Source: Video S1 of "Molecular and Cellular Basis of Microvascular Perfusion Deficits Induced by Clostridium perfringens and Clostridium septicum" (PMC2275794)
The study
The authors expose the cremaster muscle of living, anaesthetised male BALB/c mice, superfuse it with filtered culture supernatants from wild-type or toxin-mutant Clostridium perfringens or C. septicum, and use intravital microscopy to measure how much of the capillary network carries blood.

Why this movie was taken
It is the control. The muscle was superfused with sterile bacterial growth medium alone (TPG, diluted 1:1 in bicarbonate buffer) and filmed about 60 min after superfusion began, shortly after an intravenous bolus of sodium fluorescein. The dye is carried in the blood and marks perfused vessels, shown bright (white) on grey. Single greyscale epifluorescence view, 20x objective, low-light video camera. Several areas of the muscle are shown in turn, so the view changes. The printed clock runs from 11:47:50 to 11:48:00 (date 09-05-05), about 10 s over 253 frames. No scale bar.

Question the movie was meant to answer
After an hour of medium alone, which vessels in the muscle contain dye, large or small, and how are they distributed across the areas viewed?

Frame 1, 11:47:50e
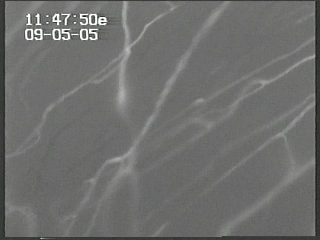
The cremaster is a thin sheet of skeletal muscle fed by arterioles, which branch into capillaries running along the fibres. Short cross-links join these capillaries, and venules collect their blood. Arteriolar smooth muscle sets how much blood enters, and open capillaries keep each fibre close to oxygen. Clostridial toxins could cut this supply by constricting arterioles, plugging vessels or damaging endothelium. This control asks what an hour of bacterial medium and surgical exposure does without secreted bacterial products.

Here blood is reaching both large and small vessels. Fluorescein fills a wider vessel that joins several finer branches, along with many thin, roughly parallel vessels, probably capillaries following the fibres. Small loops and a slender link to a wider vessel show that the interconnections carry dye too. Most vessels keep distinct edges against the darker muscle, so this small dye has not obviously flooded the tissue, though mild leakage could be missed. One bright vessel fades partway along, probably because it dips out of focus, although a block cannot be excluded.

Some areas between vessels show no dye. Unperfused vessels would be invisible there, so the perfused fraction cannot be judged. One frame also cannot give flow speed or direction, or separate arterioles from venules with certainty.

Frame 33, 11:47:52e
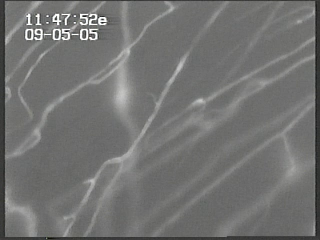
Blood is flowing briskly through fine vessels on both flanks of the bright vessel. A dark gap, probably a train of red cells excluding the plasma dye, runs down a fine branch on one flank, reaches the bright vessel within about a third of a second, appears in both limbs of the small loop on the other flank, then follows the tortuous capillary through its lower loop and out of view. The whole passage takes just over a second and dye refills behind it. The bright vessel does not darken downstream, so this fine vessel probably crosses it rather than emptying into it. Flow in the tortuous capillary therefore runs away from the bright vessel.

The bright vessel that seemed to fade partway now continues toward the central junction, making a block less likely. Its swollen spot probably marks where it turns through the depth of the muscle, stacking dye along the line of sight.

At the end of this interval the steep vessel beside it dims abruptly from its far end, leaving a sharp step between a dim and a bright stretch. Fine vessels at the margins sharpen with focus, so they need not be newly perfused. Tissue between vessels stays dark, with no obvious leak.

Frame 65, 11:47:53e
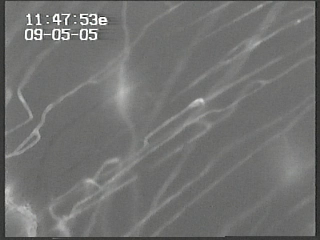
A change in blood composition sweeps down the steep central vessel toward the junction. The trailing end of a bright, dye-rich stretch, already near the far end of the vessel, travels to the junction in about a quarter of a second and then moves on along the bent fine branch, leaving a dimmer column. About a second after the first, another bright stretch ends the same way. An edge that travels cannot come from focus; dye-rich plasma is probably being followed by red-cell-rich blood. Flow here runs toward the finer branches, and the steep vessel connects with the bent branch, so it probably feeds them. Other vessels meeting at the “junction” may still only overlap.

Focus is moving through the sheet at the same time, which adds to the vessel's blur and sharpens nearly parallel capillaries, loops and hooked links beside it. These probably held dye already, at a different depth. Such cross-connections can give blood alternative routes. The bright cap on one capillary sharpens into a bend, probably where it turns through depth.

Most tissue between capillaries stays dark. A granular bright rim at the edge of the field strengthens with a faint halo as focus changes; it is not an obvious vessel and could be connective tissue, fat or some leaked dye.

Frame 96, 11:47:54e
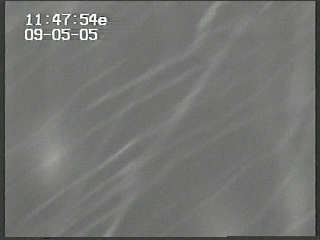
The capillary bed continues into deeper muscle and toward the neighbouring area, where many fine vessels also carry dye. As focus leaves the looped capillaries, a different, deeper vessel sharpens and shows as a continuous channel running obliquely across the fibres. It lies beside the steep central vessel, which is nearly lost to blur by now, so it adds another filled level to the network and says nothing about the steep vessel's own filling.

The view then slides sideways within a fraction of a second, carrying the diffuse bright spot with it, so the large bright vessel and small loops moved out of view or out of focus rather than emptied. Several thin, nearly parallel vessels approach the oblique vessel at shallow angles. Some probably join it, making it an arteriole feeding capillaries or a venule draining them, though overlap in depth could look similar and flow direction is unreadable.

The bright spot varies in sharpness with focus but does not spread steadily, which favours a vessel out of focus over growing leakage. The softer contrast here is mostly defocus and motion, so it says nothing about reduced perfusion.

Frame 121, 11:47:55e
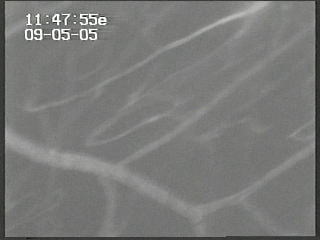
Blood fills a wide vessel and the smaller vessels around it, so dye is present from trunk to capillary in this neighbouring area too. The trunk forks at one end, and side vessels meet it from both flanks, remaining continuous with it as focus and view shift. It is therefore probably an arteriole supplying them or a venule draining them; flow direction still cannot be read. A slender vessel instead passes across the trunk and continues beyond it, with a bright patch at the overlap where the two dye columns add up, so this is more likely a crossing than a junction.

Beside the trunk, capillaries run along the presumed fibre direction, and one doubles back in a dye-filled hairpin. On the way here, some straight capillaries briefly looked beaded in sharp focus, probably because red cells interrupted the plasma dye.

The trunk sharpened as focus changed, so it did not fill or dilate. Its edges stay distinct and the intervening muscle dark, with no obvious leakage.

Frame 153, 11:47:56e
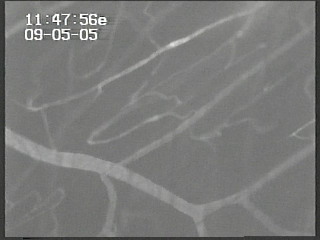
Blood is flowing along one of the brighter small vessels toward its hooked end while the surrounding network stays filled. In the vessel running past the hairpin, dye-rich plasma advances over about a second past a side branch and on toward the hook. Faint dark and bright streaks within it all move the same way, probably red cells and plasma gaps, so the direction is clear. They move more slowly through the brightest stretch than beyond it, which fits a local widening.

The straight side branch that meets the trunk near the hairpin carries fine mottling that shifts away from the trunk, several times faster than flow in the small vessel. The signal is weak, but it suggests that the trunk supplies this branch and is more likely an arteriole than a venule.

The trunk and its branches keep their calibre, with no sign of constriction. Faint dark crossbands on the trunk hold their positions, so they are not red cells passing; muscle fibres or red-cell-filled capillaries lying over it may be shading it. The slender vessel still continues faintly beyond the trunk, supporting a crossing.

More capillaries and loops appear as focus improves, between vessels the muscle stays dark, and no leak is evident.

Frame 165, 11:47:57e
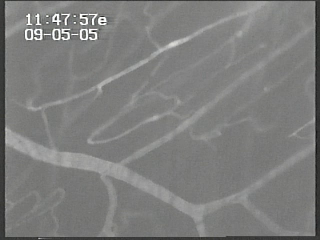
Blood is moving down a thin side branch toward the brighter small vessel. Dye first fills the part of this branch farther from the junction while the stretch next to the vessel is nearly dark; within about half a second the dye reaches the junction and the branch is continuous. Its neighbours keep their sharpness, so a focus change is unlikely. A short train of red cells, followed by plasma, probably passed through.

The branch is therefore a tributary. With flow in the bright vessel itself running toward the hooked end, this suggests that the vessel collects blood, perhaps as a post-capillary venule, though capillaries can also converge. A slender link from near the hooked end reaches the trunk's edge, but contact in projection does not show that it empties there, and flow away from the trunk in its straight side branch argues against the trunk being a draining venule.

The bright swellings on this vessel and on the hairpin stay fixed, so they are probably local widenings or turns through depth rather than moving plasma. The trunk keeps its calibre, and no leak is evident.

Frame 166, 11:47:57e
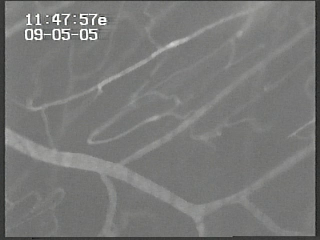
The vessels keep the same distribution of blood over a single frame, about a twenty-fifth of a second. The trunk, its side vessels, the brighter small vessel and the hairpin all stay filled, and the trunk holds its calibre, so there is no sign of constriction or stoppage. At the speed seen in the small vessel, red cells would move only a short way along it in this time, so no new region could be expected to fill or empty.

The slight softening of thin capillaries and of the loops on the trunk's other side affects the whole field at once and comes from image processing, so it is not lost perfusion. The fine mottling inside the trunk is too close to camera noise to be read as red cells. The fixed dark band beside the slender link still fits tissue or another vessel lying over the trunk.

The slender link seems to continue faintly past the trunk, so it may cross rather than join it. The muscle between vessels stays dark, with no obvious leak.

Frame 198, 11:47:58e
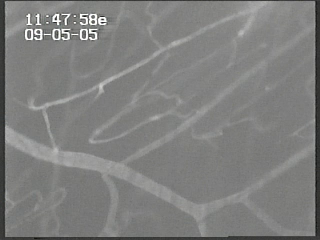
Dye-rich plasma is moving along the brighter small vessel and into the slender link toward the trunk. Over about a second the vessel's brightest stretch shifts from near the upper side branch toward its hooked end. The link, dim at first, then brightens, most strongly at its end next to this vessel, and small flickers in it appear at that end just before they reach the trunk's edge. Flow in the link therefore runs away from the bright vessel. The spur and some distant branches also sharpen, so a small focus change adds to the brightening.

The link now ends in a bright spot at the trunk's edge, which could be a junction or a turn through depth. The faint continuation beyond the trunk could be the same vessel crossing or a deeper one in line with it. Reaching the trunk's edge is not enough to show that the trunk drains it.

The trunk, hairpin and capillary loops stay filled, calibre holds, and no leak is evident.

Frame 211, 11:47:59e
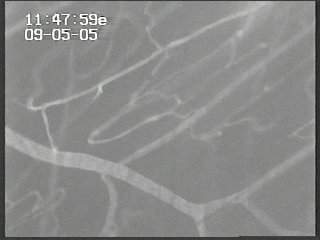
Two streams converge at the slender link. As focus shifts slightly, a broader, blurred, winding vessel becomes clearer at the hook, so the hook is probably a turn through depth rather than an end. Faint bright and dark streaks in the winding vessel move toward the hook, while those in the bright small vessel also move toward it from the other side. The winding vessel is therefore another inflow, not a second way out, and the link probably carries away blood from both. This makes the bright vessel part of a converging, post-capillary stretch more likely.

The faint stretch beyond the trunk stays visible, but its connection with the link remains unclear. Far from the hook, cross-linked parallel capillaries look more continuous while a neighbouring bright segment softens, so these are refocused rather than newly filled.

Muscle and vessels brighten together over a few tenths of a second by about the same proportion, which fits a change in camera gain or lighting rather than leaking dye. The trunk keeps its calibre, and the hairpin and loops stay filled.

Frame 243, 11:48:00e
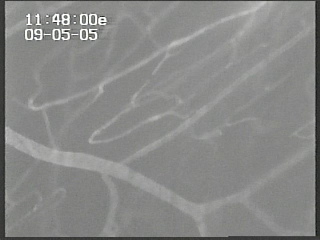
Blood in the slender link most likely bypasses the trunk. Focus first moves one way, and the winding vessel sharpens as a narrow channel continuous with the hook while the link softens. It then sweeps the other way and back within about a second: the trunk and hairpin blur while the link and a second capillary sharpen, converge at the bright spot and continue as one fine vessel across the trunk and beyond. The spot is therefore probably a capillary Y-junction overlying or underlying the trunk, although stacked vessels remain possible. Flow in the second capillary is unreadable, so the link's blood may leave by the onward vessel, by that capillary or by both.

Other capillaries, including a small hooked one beyond the trunk, sharpen at that depth and fade on return, so they were already perfused. The spur now shows as the start of a longer branch heading toward the trunk.

The trunk keeps its calibre and no leak is evident. After an hour of medium alone, vessels of all visible sizes carry dye in both areas and at several depths, though unperfused capillaries would remain invisible.

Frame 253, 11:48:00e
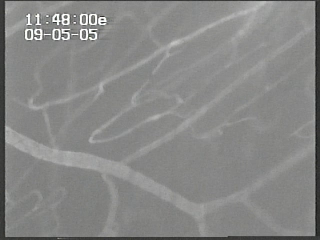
Blood keeps flowing to the end of the clip, and no vessel visibly stops, narrows or leaks over this last fraction of a second. Streaks still move along the bright small vessel toward its hook, and the curved branch meeting it still delivers blood to the junction. A small focus change accounts for most of what differs: the curved branch becomes continuous, a faint capillary appears behind the bright vessel, and a thin vessel on the trunk's far branch side extends to the edge of the field, while the hairpin and hook soften a little. These vessels therefore probably already held blood.

The side branch near the hairpin keeps a short dark gap that has not moved since it first came into focus, so it is a dip in depth or something shading the vessel rather than passing red cells. Dye lies on both sides of it.

This control therefore shows trunk, branches and capillary loops still carrying dye after an hour of medium, in the areas viewed, with flow directly visible in some of the small vessels. It cannot give the perfused fraction. Mottling moving away from the trunk in a side branch favours an arteriole, but does not prove it.

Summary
The cremaster is supplied by arterioles whose smooth muscle sets inflow; capillaries along the fibres carry blood past each fibre and into venules. Dye in the plasma shows which routes carry blood. From 11:47:50 a dark gap, probably a train of red cells, runs along a fine vessel, apparently crosses the bright vessel and passes down a tortuous capillary in just over a second. Around 11:47:52, and again at 11:47:53, the end of a dye-rich stretch sweeps down a steep vessel toward its finer branches. Focus also moves through the muscle, and at 11:47:54 the view slides to a neighbouring area, revealing filled vessels at several depths. From 11:47:55 a forked trunk, its side branches, a hairpin and capillary loops stay filled. Streaks show blood moving along a small vessel toward its hooked end, joined by a side branch and by a winding vessel, and leaving through a slender link. In a straight side branch, weak mottling moves away from the trunk, so the trunk is probably an arteriole. Its calibre holds to 11:48:00, with no obvious leak around it.

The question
After an hour of medium alone, dye fills both large and small vessels: trunks, side branches, thin parallel capillaries, cross-links and loops. They are spread through both areas I could distinguish, and at several depths. The frames at 11:47:51 to 11:47:53 (first area) and 11:47:57 to 11:48:00 (second area) show this best; 11:47:54 is blurred but still shows many filled vessels. Several small vessels also show moving red-cell gaps, so the dye there reflects continuing flow and not just earlier filling. In resting rat spinotrapezius about 85% of capillaries carried continuous red-cell flow [PMC8087980]; this movie cannot give such a fraction. Unperfused capillaries are invisible, focus hides others, and there is no scale or pre-treatment view.

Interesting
1. Red cells and plasma pass through these vessels in alternating stretches. Moving gaps or edges appear in the tortuous capillary and steep vessel (11:47:50 to 11:47:53) and in the bright small vessel and its tributary (11:47:56 to the end), so oxygen delivery may fluctuate even where plasma flows. I am confident that the stretches move, less so of their exact content. Labelled red cells and fast imaging at fixed focus would measure their flux.

2. Fine vessels seem to cross larger ones without emptying into them: one red-cell train apparently passes the bright vessel (11:47:50 to 11:47:51), and the slender link probably joins another capillary and crosses the trunk (refocusing around 11:48:00). Capillaries could thus connect tissue on both sides of a large vessel. Confidence is moderate, because stacked vessels could look alike. A confocal or two-photon depth stack with tracked red cells would test it.

3. Muscle between most vessels stays dark although fluorescein is small. This fits an intact endothelial barrier, but the short time since injection and binding to plasma albumin could also limit visible leakage. A granular bright rim at the edge of the first area strengthens as focus changes and could be connective tissue, fat or leaked dye. A field-wide brightening near 11:47:58 affects vessels and muscle in proportion, so it is probably camera gain or lighting. Confidence in barrier function is low. Longer fixed-focus recordings with dextrans of different sizes, plus a histamine positive control, would test it.

